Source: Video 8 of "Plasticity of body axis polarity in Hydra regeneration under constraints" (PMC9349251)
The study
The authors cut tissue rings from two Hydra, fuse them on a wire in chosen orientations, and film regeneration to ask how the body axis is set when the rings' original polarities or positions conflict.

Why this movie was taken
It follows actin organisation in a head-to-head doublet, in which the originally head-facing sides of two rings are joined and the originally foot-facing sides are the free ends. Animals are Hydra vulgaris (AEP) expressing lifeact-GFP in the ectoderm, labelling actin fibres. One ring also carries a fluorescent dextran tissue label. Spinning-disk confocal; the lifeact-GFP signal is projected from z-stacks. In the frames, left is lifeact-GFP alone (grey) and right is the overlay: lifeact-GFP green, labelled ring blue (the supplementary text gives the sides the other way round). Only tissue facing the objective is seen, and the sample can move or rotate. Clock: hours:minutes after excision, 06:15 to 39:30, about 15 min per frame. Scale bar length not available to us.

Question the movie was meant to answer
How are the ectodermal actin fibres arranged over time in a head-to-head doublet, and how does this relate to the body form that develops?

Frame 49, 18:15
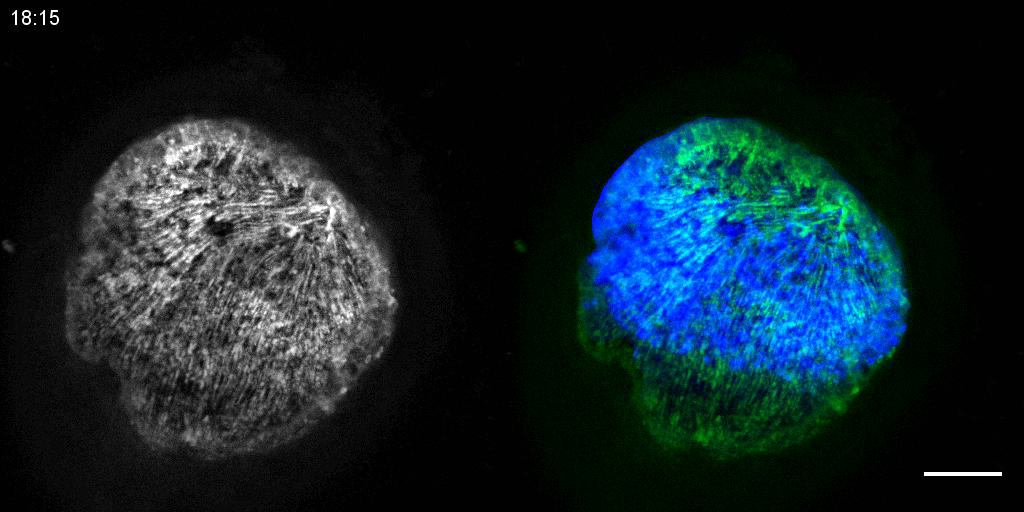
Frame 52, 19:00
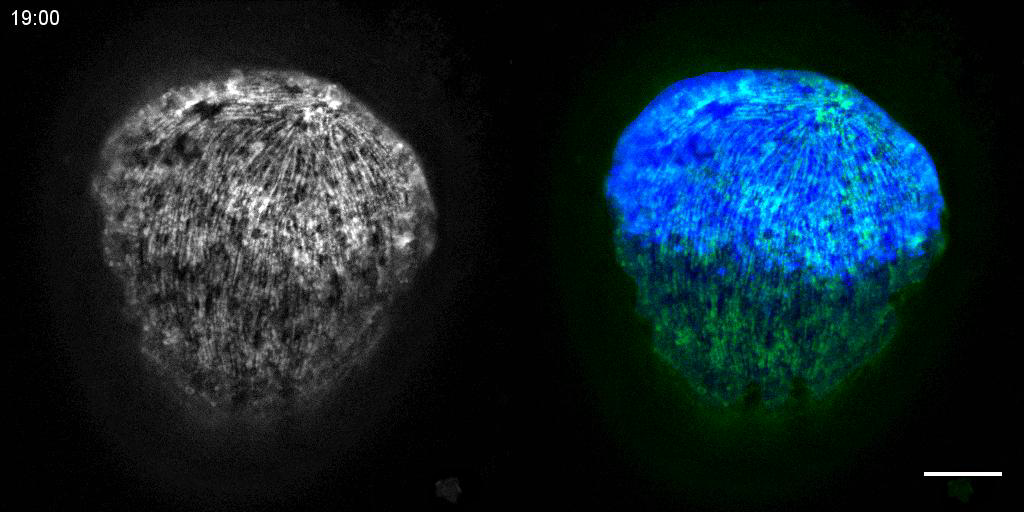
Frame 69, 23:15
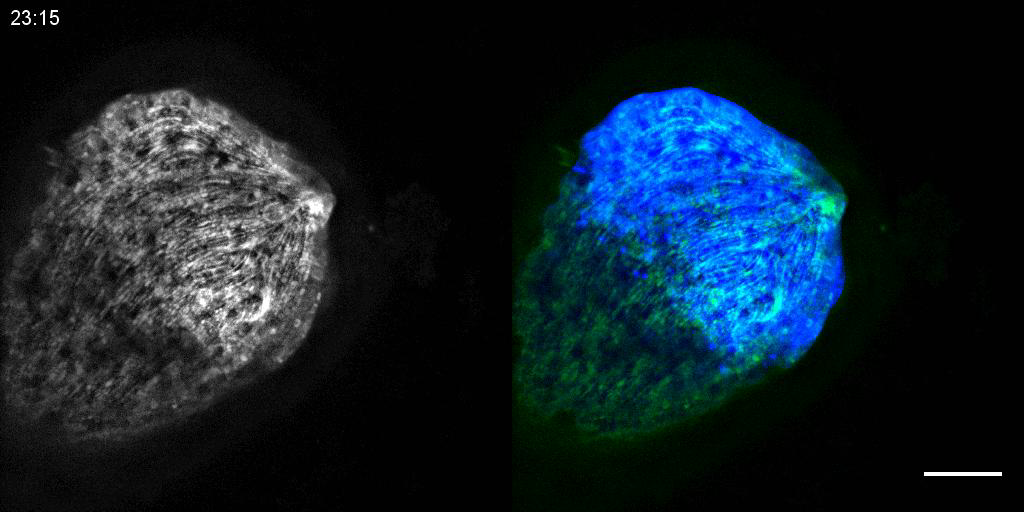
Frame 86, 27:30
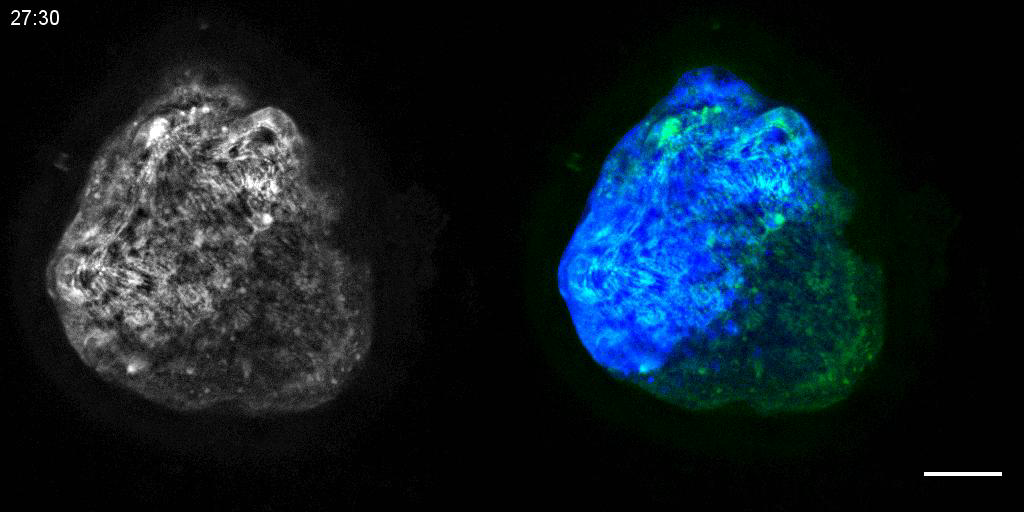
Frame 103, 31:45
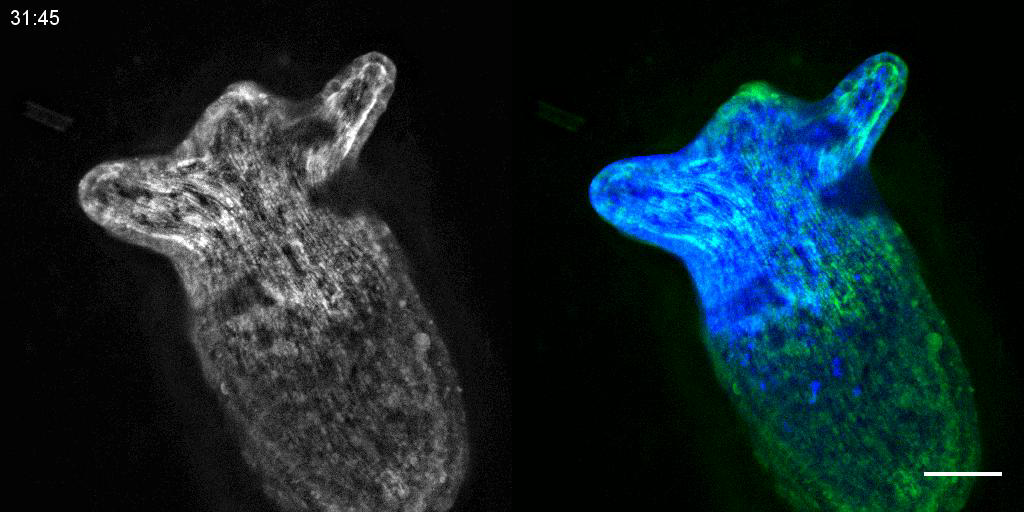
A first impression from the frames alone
A head forms at an originally foot-facing end while the ectodermal fibre axis never turns. Seen: the free end of the labelled ring keeps a convergent fibre array, tapers to an actin focus, grows flanking tentacles from about 25:00, and shows an aster around a probable mouth site at 37:30-39:30. Body fibres run parallel across the dextran border throughout, and no protrusion arises at the junction. Known: a cut piece normally makes its head at its head-facing side. Inference: this ring reversed its head-foot direction without changing the line along which its fibres run. The trunk and the unlabelled free end then fit one shared direction. So fibre line and polarity direction can be separated, and the end that wins is not the one predicted by inherited polarity. The study was designed to test this conflict, so the outcome may be anticipated, and this is a single sample.

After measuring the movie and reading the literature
Hydra head regrows at a former foot-facing end
When two Hydra tissue rings were joined by their head-facing sides, the new head in this sample grew at a free end that had faced a foot, while its muscle-like fibres kept the same line for at least the first 25 hours; this is the result the authors made the movie to show.

One part of the reading falls short: that the fibres never turn could be measured only to about 25 h. The rest stands, and it is the paper's own result.

Hydra rings normally regrow a head at the side that faced the parent's head. Here two rings were joined by those sides, so both free ends had faced a foot. In this one sample the head appears at a free end, in the dextran-labelled ring: an aster there from the first frame, a bright focus at 18-23 h, tentacle bumps from about 25 h, and a probable mouth hole with converging fibres at 37:30-39:30. No sampled view shows a bump at the junction.

Across the junction, fibres lie within 15 degrees of the border normal in 17 of 18 usable frames to about 25 h; the exception is frame 66. In the middle-head doublet, Movie 9, the same measure passes 1 of 22 frames at matching frame numbers, so it can see fibres turn. From frames 76 to 99 it passes 17 of 23 here, and the labelled ring only 12 of 23. Tentacle bases and a ragged label edge may explain that; I did not test it. Later body fibres look axial by eye.

The best explanation is that the labelled ring reversed its head-foot direction while its fibres kept their line. Mounting orientation cannot be seen; it rests on the caption. The label argues against a head from junction tissue. Two of two opened reversal movies repeat the edge head by dye and bright field; three of three others do not. Why the edge wins is untested here, and the authors do not call the aster the cause.

None of this is new. The caption names the outcome and the early aster. Figure 5 draws unbroken fibres through the junction and shows stills of this sample. The text calls the fibres aligned but not polar and counts edge heads in 45 of 145 doublets. Figures 2E, S4 and S5 extend it to other mountings. PMC8872179, which I opened, already separates axis line from polarity. What remains is a modest angle count from one movie, with a positive control.

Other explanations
1. Labelled ring mounted the other way round. For: mounting is not visible, and a normal single ring gives the same fibre picture (Movie 7). Against: caption, and the outcome is 45/145, with an independent dye movie. 0.03.
2. Head came from junction or unlabelled tissue. For: some blue cells scatter past the border late. Against: tip and tentacles are blue from the first bump and the border stays behind them. 0.01.
3. A second, middle head on the hidden side (11/145 form both). Against: many rotated views show none. 0.03.
4. Fibres turned or re-formed between frames. For: 15-min sampling, gaps, frame 66, and the poor labelled-ring score after 25 h. Against: ordered axial array in side views at 10:00, 12:00, 18:00-19:30 and 23:15-24:45. Under 0.05 to 25 h; local turning near tentacles later is likely and ordinary.

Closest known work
Nearest: PMC9349251 (source, opened): same sample, same claim. Left as new: only my angle counts.
PMC8872179 (opened, passages): same group; treats axis alignment and polarity as separate features and says apolar fibres cannot carry polarity memory; differs in that folded strips preserve polarity.
PMC11925399 (opened, passages): asters and actin foci mark the future head in tissue pieces, with stretching and rupture; no reversal in what I read.
PMC11740953 (opened, keyword passages; abstract): compression adds defects and heads; no ring doublets in what I read.
The source cites earlier polarity switching by grafting and drugs (refs 20-23); not opened.

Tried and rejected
Principal-axis border fit: ragged late border flips its axis. Otsu filter: kept 1 main frame. Linear-separator border: kept. "Never turns" to 39:30: not upheld as a measurement after about 25 h. Whether the 18-23 h focus became the mouth or a tentacle tip: followed by eye to the central bump at 24:15-28:00; the mouth hole appears in a new view at 37:30, so that link is likely, not tracked. Junction turning as an early predictor: rejected, see novel case.

